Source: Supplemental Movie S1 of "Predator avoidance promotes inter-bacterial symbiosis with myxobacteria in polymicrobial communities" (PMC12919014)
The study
The authors isolated swarms from rhizosphere soil that could not be purified to a single species. Each contains a myxobacterium, from a group known for preying on other microbes, and a Microvirga species. They sequenced the swarms, compared genomes, modelled metabolism and filmed cell contacts.

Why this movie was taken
It shows the WIMLSP2 swarm alone, with no added bacteria. Long rods are Archangium WIMLSP2; small rods are Microvirga WIMLSP2. Cells are unlabelled, in a single greyscale panel. A liquid culture was spotted on a 1% TPM agar pad and filmed after the spot dried, with a 60x objective, every 20 s for 2 h. Scale bar 10 µm. White arrowheads were added by the authors.

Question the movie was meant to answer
What happens to Microvirga cells when Archangium cells touch them, and how often, if at all, do they lyse?

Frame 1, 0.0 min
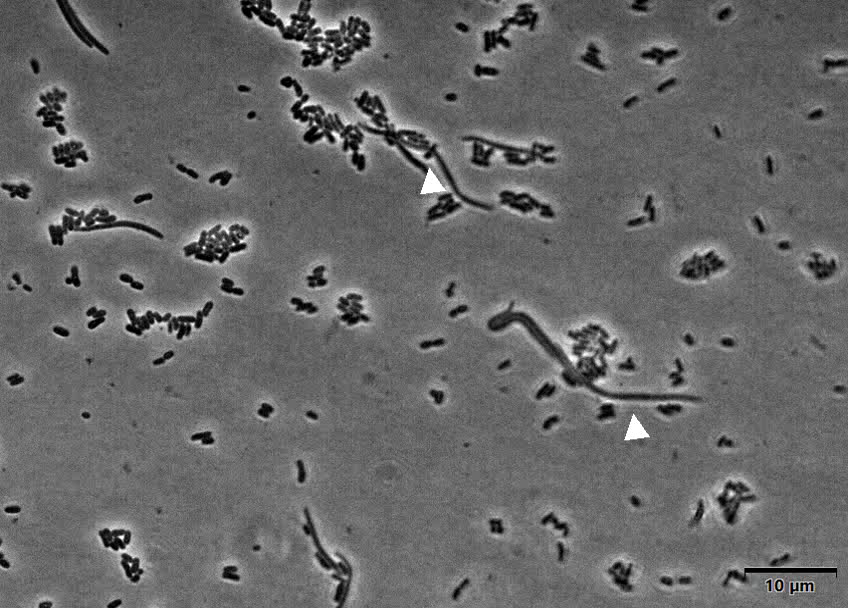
The system is a two-species soil swarm on a surface. *Archangium* cells are the long, flexible rods, and *Microvirga* cells are the far more numerous short rods. Myxobacteria generally glide along their long axis, reverse, and travel in aligned groups. In the well-studied *Myxococcus xanthus*, killing requires contact: secretion machinery at the contact site damages the prey envelope, and secreted enzymes help digest what leaks out. TPM agar is a buffer with essentially no food, so a hungry *Archangium* would have reason to attack. Yet these partners resist separation, so the movie tests whether touch means death, tolerance or only occasional lysis. Intact cells are phase-dark because their cytoplasm is dense, so a lysing cell should fade to a pale ghost.

Contact is already established. Several *Archangium* cells lie against *Microvirga* clusters, including at both arrowheads, and the thick, bent body at the lower one is probably several *Archangium* cells aligned side by side. Most *Microvirga* cells are dark and sharply outlined, including many touching *Archangium*, and others sit alone or in small clumps as untouched comparisons. A few beside the *Archangium* at each arrowhead look paler, perhaps from earlier damage, but crowding or focus could explain that. One frame cannot show motility or killing.

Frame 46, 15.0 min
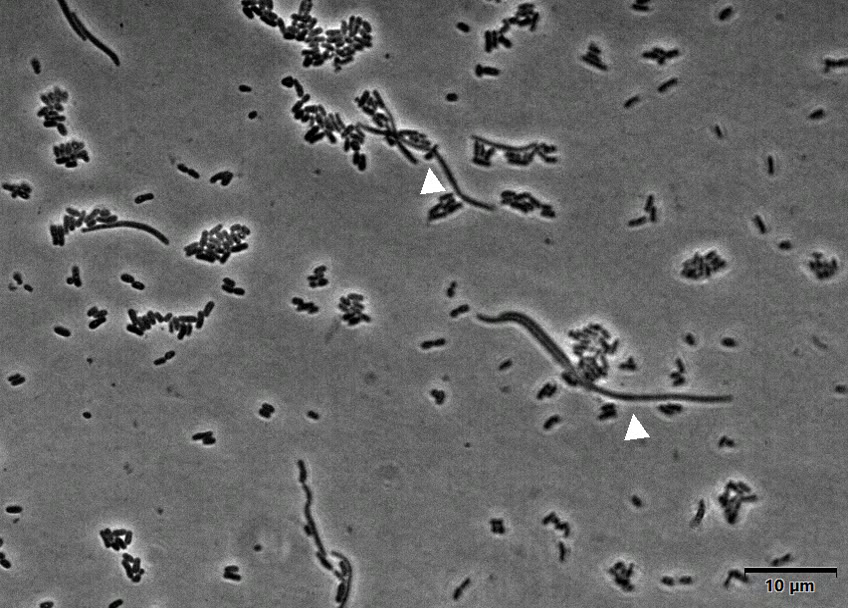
The *Archangium* cells are actively motile, gliding lengthwise and reversing, while the *Microvirga* cells stay almost in place. At the lower arrowhead, the group's leading end withdraws toward the *Microvirga* cluster by 5 min, then advances again and ends beyond its starting point. This takes about 7-8 µm in under 3 min, similar to gliding in *M. xanthus*. The thick body repeatedly splits into slender strands and regroups, supporting the reading of several cells sliding along one another. Reversals probably reflect swapped front and rear poles, as the Frz-MglA system does in *M. xanthus*.

Reversal also brings repeated touches. The cell at the left shuttles out to a neighbouring *Microvirga* clump and back, and a lower one glides up to a lone *Microvirga* cell. Those contacted cells stay dark and whole, and the pale ones at the arrowheads do not clearly fade further. So brief touch is not immediately lethal here, though delayed lysis remains possible.

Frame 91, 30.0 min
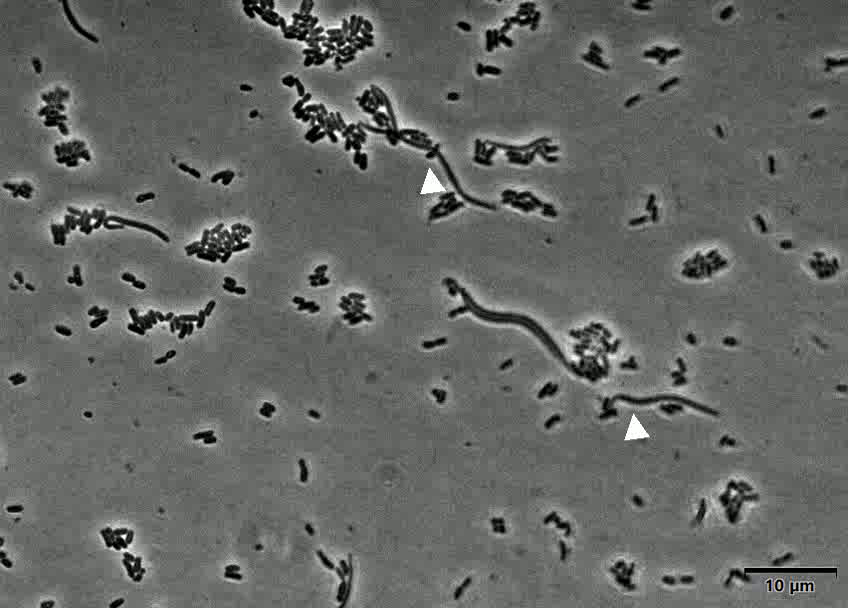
The *Archangium* cells keep patrolling by gliding and reversing, and repeated contact still causes no clear *Microvirga* lysis. At the lower arrowhead the long body parts into two groups with a gap between them. The group on the far side of the cluster thins to one slender strand by 25 min while the other thickens, and by 27 min the first is thick again. This supports several independent cells, probably swapping between groups.

The touched cells give a useful test. One *Archangium* reaches a lone *Microvirga* pair by 20 min and has withdrawn by 23 min, leaving the pair dark. The two *Microvirga* at that group's forward end are touched repeatedly and stay dark. Near the bottom edge, *Microvirga* left behind by a retreating *Archangium* also look whole.

At the upper arrowhead, *Archangium* lies almost still against its neighbours, and the pale cells there do not visibly worsen. Sustained contact is therefore also tolerated so far, perhaps because killing is not triggered or *Microvirga* resists it; rare or slow lysis remains possible.

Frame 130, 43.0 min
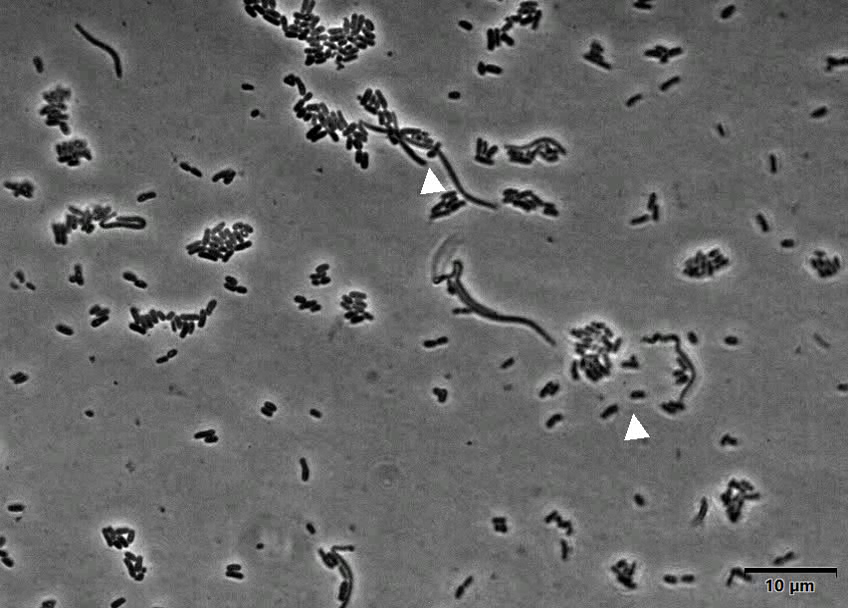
The *Archangium* cells abandon *Microvirga* they have touched for many minutes, and those cells are still whole, so contact is not quickly lethal here. At 34 min a slender strand slides past the cluster to reach the far group, and by about 37 min a *Microvirga* from the pair near the lower arrowhead has been dragged roughly 3 µm along the moving *Archangium* surface. The bodies then part, and the near group has withdrawn from the cluster by 39 min. The far group bends away from the arrowhead and settles in an arc among other *Microvirga* by 41 min. The *Microvirga* it leaves behind, including the dragged cell, stay dark, and the vacated cluster has not collapsed into ghosts, so its earlier paleness was probably mostly crowding or optical halo.

Elsewhere, the left-hand *Archangium* folds into a hairpin, showing how flexible these cells are. At the upper arrowhead, contact persists without clear lysis.

A faint arc appears at the near group's outer end by 39 min and lengthens. It might be deposited slime or a cell lifted out of focus; a lysed *Archangium* cannot be excluded, but it does not look like *Microvirga* lysis.

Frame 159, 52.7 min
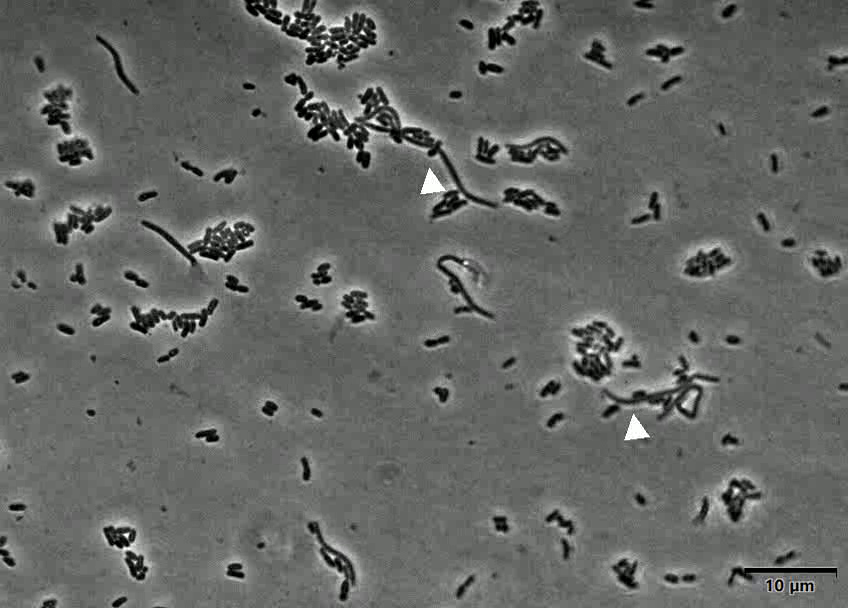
The *Archangium* cells regroup around the lower *Microvirga* cluster, and this second round of contact still produces no clear lysis. Between 46 and 48 min a long strand leaves the near group and glides about 10 µm along the cluster's edge, then meets the far group, which has coiled into a loop. By 52.7 min they form a looped tangle around several *Microvirga*. Cells touched earlier and now contacted again remain dark where they can be resolved.

The faint arc disappears by 48 min as the near group rearranges, and another faint end appears on the remaining cell by 51 min. That argues against a fixed slime deposit or a lysed *Archangium* and favours a flexible cell end lifting out of focus.

The left-hand *Archangium* unfolds, leaves its *Microvirga* clump intact and reaches the next cluster by 51 min. At the upper arrowhead, one strand pulls back and bends over its neighbours without visible ghosts. Tolerance therefore still fits best, though delayed lysis within the tangle cannot be excluded.

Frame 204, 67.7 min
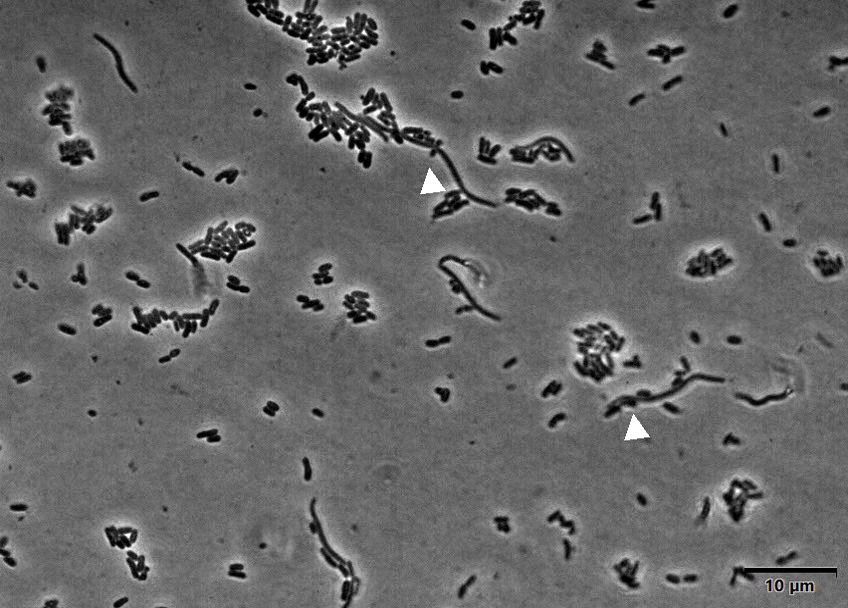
A *Microvirga* rod held across an *Archangium* at the end of the upper-arrowhead chain begins to collapse, the first sign of lysis here. It is thick and dark until about 64 min, then narrows and pinches where the two cells cross, leaving by 67.7 min a rounding piece on one side and a thin stub on the other. Its neighbours keep their outlines, so focus loss does not explain it. The rod had been in contact since the start, far longer than the 5-10 min *M. xanthus* usually needs to kill prey (PMC10433427), so this death is delayed. Nearby, an *Archangium* strand uncoils and threads through the cluster by 60 min, then partly withdraws. The *Archangium* on the next small clump stretches over all its cells at 61-63 min and retreats by 65 min, leaving them dark.

At the lower arrowhead the tangle compacts at 55 min and opens by 58 min, and one cell glides clear between 60 and 63 min. As the rest straighten, they carry one *Microvirga* about 2-3 µm back to the arrowhead. That cell and the others from the tangle remain dark.

The central *Archangium* seems to shorten at 58-60 min, with a faint arc beside it, then regains its dark length by 63 min. Such recovery rules out lysis of that cell and supports an end lifting out of focus. The left-hand cell's pale tail probably has the same cause.

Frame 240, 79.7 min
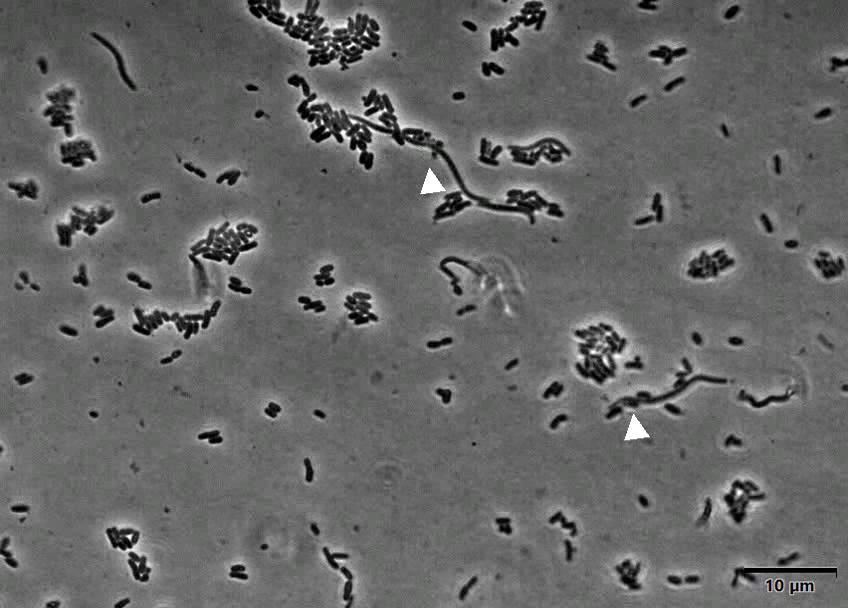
*Microvirga* cells now lyse at several *Archangium* contacts, while most touched cells stay whole. At the upper arrowhead the collapsing chain-end rod becomes a dark bead and a shrunken stub by about 68 min, with its middle lost. A *Microvirga* beside it in the chain probably pales between about 70 and 80 min, although an overlying strand makes its start uncertain. In the next clump, a rod that *Archangium* last visibly touched at about 64 min turns from dark to grey between 77.3 and 78.7 min, while the cells pressed against it stay dark. That sudden loss of contrast fits an envelope giving way and cytoplasm leaking out. If the touch caused it, damage preceded lysis by about 14 min; an unrelated death is possible. The cell carried to the lower arrowhead also starts to pale at about 79 min, after some 30 min among the *Archangium*.

The predators keep moving. A strand slides out of the upper cluster by 69.7 min, runs beside its neighbour, bridges to the next lower clump by 73.7 min and curls around it, perhaps following a neighbour or slime trail. Near the bottom edge, the *Archangium* withdraws after 70 min and leaves a chain of dark *Microvirga*.

The central *Archangium* loses dark length by 73.7 min as its faint arcs lengthen, which suggests gliding out of focus. The cell beyond the lower arrowhead shortens by 75.7 min, then re-extends, supporting that reading.

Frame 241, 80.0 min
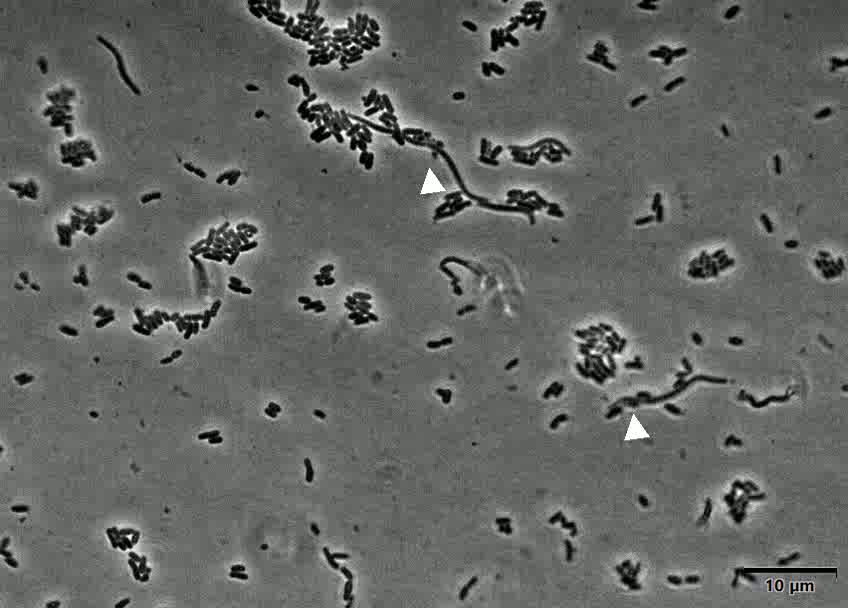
The *Microvirga* carried to the lower arrowhead is losing its dense contents: it is paler than a few minutes ago while the cells within 2 µm of it stay dark, so this is probably the start of lysis rather than focus loss. It still lies along the *Archangium* group, which holds its place. At the upper arrowhead the bead and stub left by the chain-end rod persist, and the grey rod in the next clump stays grey, so those losses of contrast are lasting. The other *Microvirga* touching *Archangium* remain dark and whole, so contact alone does not predict death.

The isolated *Archangium* near the upper left glides about 0.7 µm along its long axis in these 20 s, roughly 2 µm/min. It touches no neighbour, so it can move without a *Microvirga* cell or another *Archangium* beside it, probably using a surface-gliding motor like the one in *M. xanthus*. The central *Archangium* has still not recovered its dark length, and the left-hand cell keeps its blurred tail.

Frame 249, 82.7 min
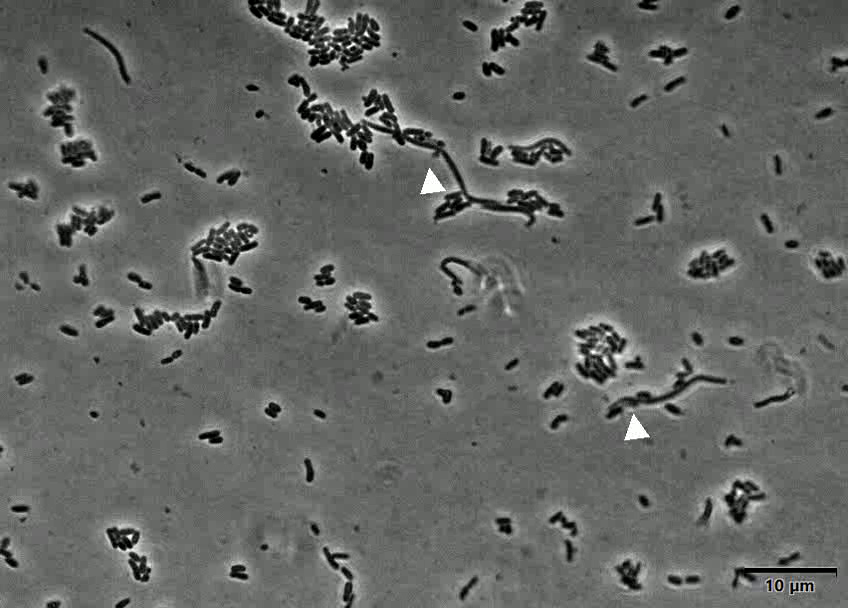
The *Microvirga* beneath the *Archangium* group at the lower arrowhead keeps fading into a grey ghost, with no change in the cells beside it. A loss spread over minutes, while the *Archangium* lies almost still along it, fits leakage and digestion of a dying cell. In the upper chain the bead, stub and a grey ghost beside them are unchanged. An *Archangium* strand draws roughly 2 µm out of the upper cluster, leaving dark cells there, and the body bridging to the lower clump thins and straightens. Killing is therefore selective.

The *Archangium* beyond the lower arrowhead is probably gliding out of the focal plane. Its trailing tip advances about 1.5-2 µm, mostly after 81.7 min, as its dark length shrinks and a faint coil grows at the opposite end. That coordinated movement favours translocation over lysis in place. It may be pushing into or under the agar surface, as some myxobacteria do, although lifting off the pad is also possible.

The solitary *Archangium* slows, nearly stops at about 81.7 min, then reverses and backs up more than 1.5 µm by 82.7 min with no neighbour touching it, so reversal does not need contact.

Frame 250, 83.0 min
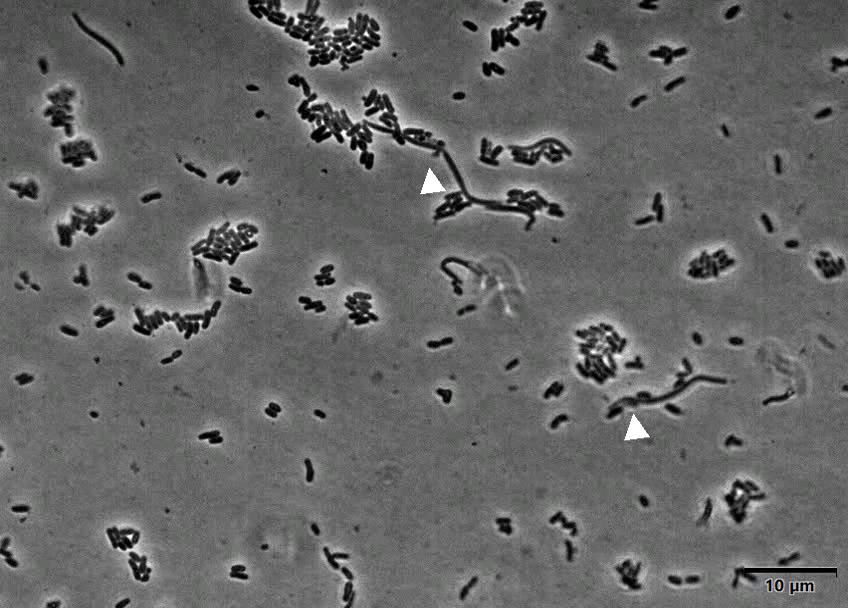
The isolated *Archangium* near the upper left speeds up on its reversed run. Both of its ends shift about 2 µm along its axis in 20 s, roughly 6 µm/min against about 2 µm/min at 80 min. Because the whole rod moves without shortening, this is true gliding, and it happens with no neighbour in contact. The uneven speed probably reflects changing engagement of its motility machinery with the surface.

The *Archangium* beyond the lower arrowhead keeps drawing its trailing tip toward its faint coil, losing about 1 µm of dark length. That continued directional movement adds support for gliding out of the focal plane rather than lysing in place.

The affected *Microvirga* do not recover: the one under the lower-arrowhead group stays pale, as do the remnants at the end of the upper chain, while most other touched cells stay dark. The left-hand *Archangium*'s end at its *Microvirga* cluster looks slightly paler, perhaps as it also leaves focus, but the change is too small to interpret.

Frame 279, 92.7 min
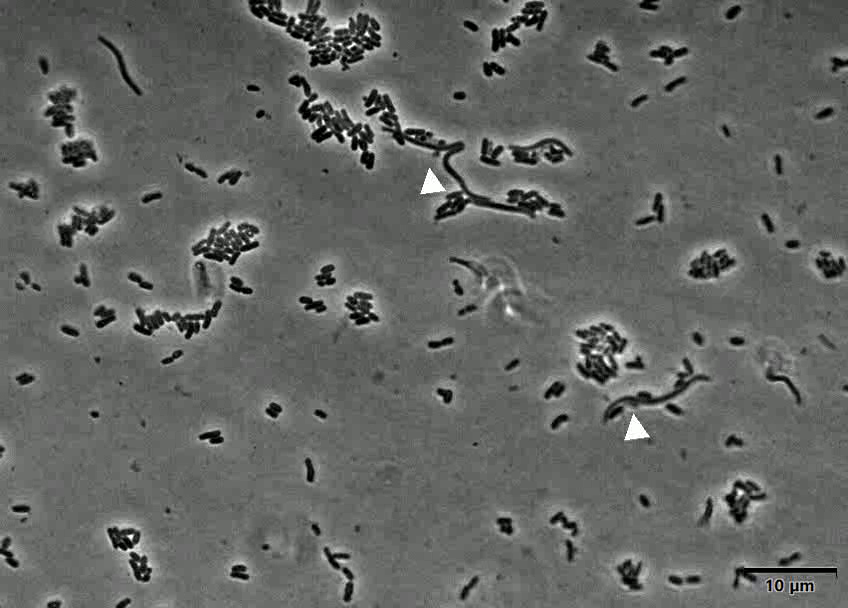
The dying *Microvirga* at the lower arrowhead becomes a pale, blurred ghost beneath the *Archangium* group, which stays along it and bends around an intact neighbour. Remaining with the remains would let a hungry *Archangium* take up what leaks out, though feeding is not visible. At the upper chain, the stub of the collapsed rod shrinks further between about 83 and 88 min while its bead stays dark. Under the *Archangium* draped over the next clump, one more *Microvirga* may fade at 84-90 min, but crowding makes that uncertain. The other touched cells remain whole.

The *Archangium* cells go on gliding and reversing. At the upper arrowhead, one tip withdraws from the lower clump while a strand leaves the upper cluster, and the bridge bows into an S by 92.7 min, probably as cells slide toward their junction. The isolated *Archangium* advances about 4 µm, backs up by 88 min, then advances to nearly the same turning point, all without neighbour contact.

The cell beyond the lower arrowhead regains its dark length by 88 min while its faint coil shrinks, which makes lysis unlikely and supports reversible movement out of focus. The central cell's hook pulls back after 89.3 min as its faint arcs lengthen, so it is probably gliding into that out-of-focus region. The *Microvirga* beside its former tip stay dark.

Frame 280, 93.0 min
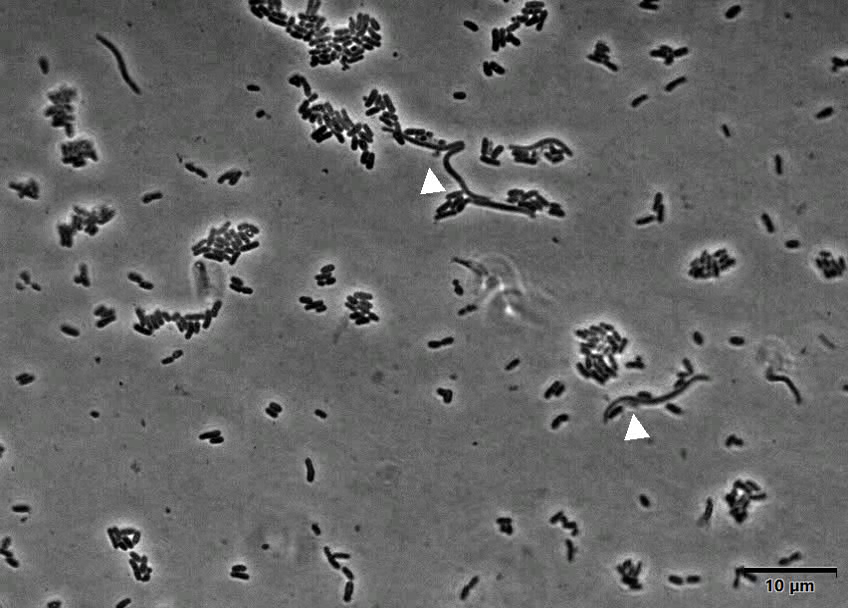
The system barely changes over these 20 s, which fits *Archangium* cells that glide in bursts with pauses between them. The isolated *Archangium* near the upper left shifts only about 0.3 µm along its axis, roughly 1 µm/min, well below the 6 µm/min it reached at 83 min. At the upper arrowhead the S-shaped bridge keeps its bend, and the group at the lower one stays curved around an intact *Microvirga* and over the pale one, so these contacts are being held rather than remade. The *Microvirga* ghosts and fragments at both arrowheads stay pale next to dark neighbours, as expected for cells that have lost their contents.

The remaining in-focus end of the central *Archangium* looks slightly thinner and paler beside its faint arcs. That fits continued movement out of focus, but the change is small, and unlike the cell beyond the lower arrowhead it has not yet recovered its dark length, so damage to this cell cannot be excluded. The *Microvirga* beside it remain intact.

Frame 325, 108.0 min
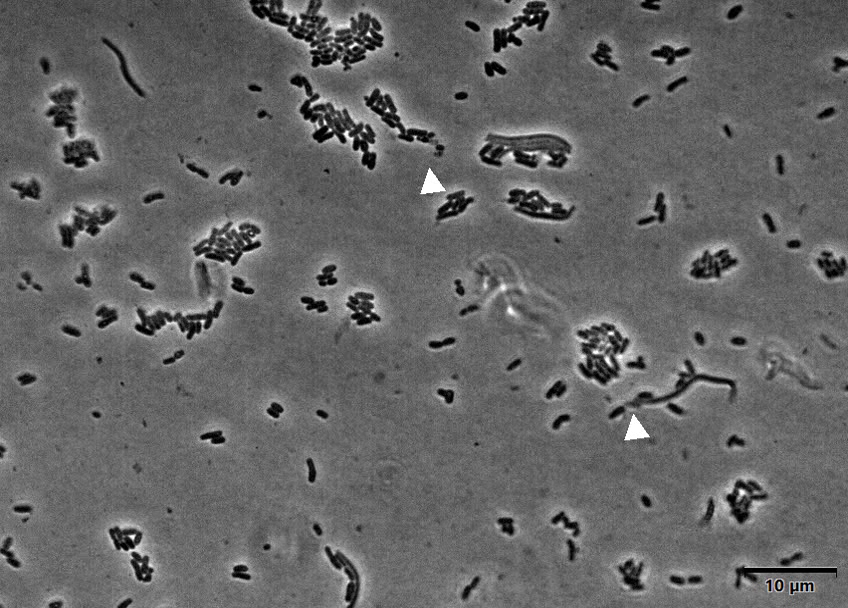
The *Archangium* cells at the upper arrowhead move on from the site of lysis and assemble into a side-by-side raft along the next clump. One *Archangium* stays curved along the far lower clump, where the others part from it by 95.3 min. The rest extend toward the *Archangium* already at the raft clump, reach it by 98 min, leave the near lower clump by 100.7 min and quit the upper chain by 105.3 min. Cell-to-cell adhesion or slime following, as in *M. xanthus*, probably guides this gathering. Their departure exposes what is left at the chain's end: a dark bead, a small fragment and grey wisps where intact rods once lay. The rest of the chain and both lower clumps stay dark, so they killed few of the cells they touched.

At the lower arrowhead, the group's rear end draws forward at about 104-106 min and uncovers the pale ghost of the *Microvirga* it had covered, between neighbours that are still dark. The bottom-edge *Archangium* returns to its *Microvirga* chain by 98 min without clear lysis.

The central cell and the one beyond the lower arrowhead lose their last dark ends by 95.3 and 98 min, probably leaving focus as the latter did earlier. The isolated *Archangium* twice shuttles about 4 µm out and back, turning at nearly the same place.

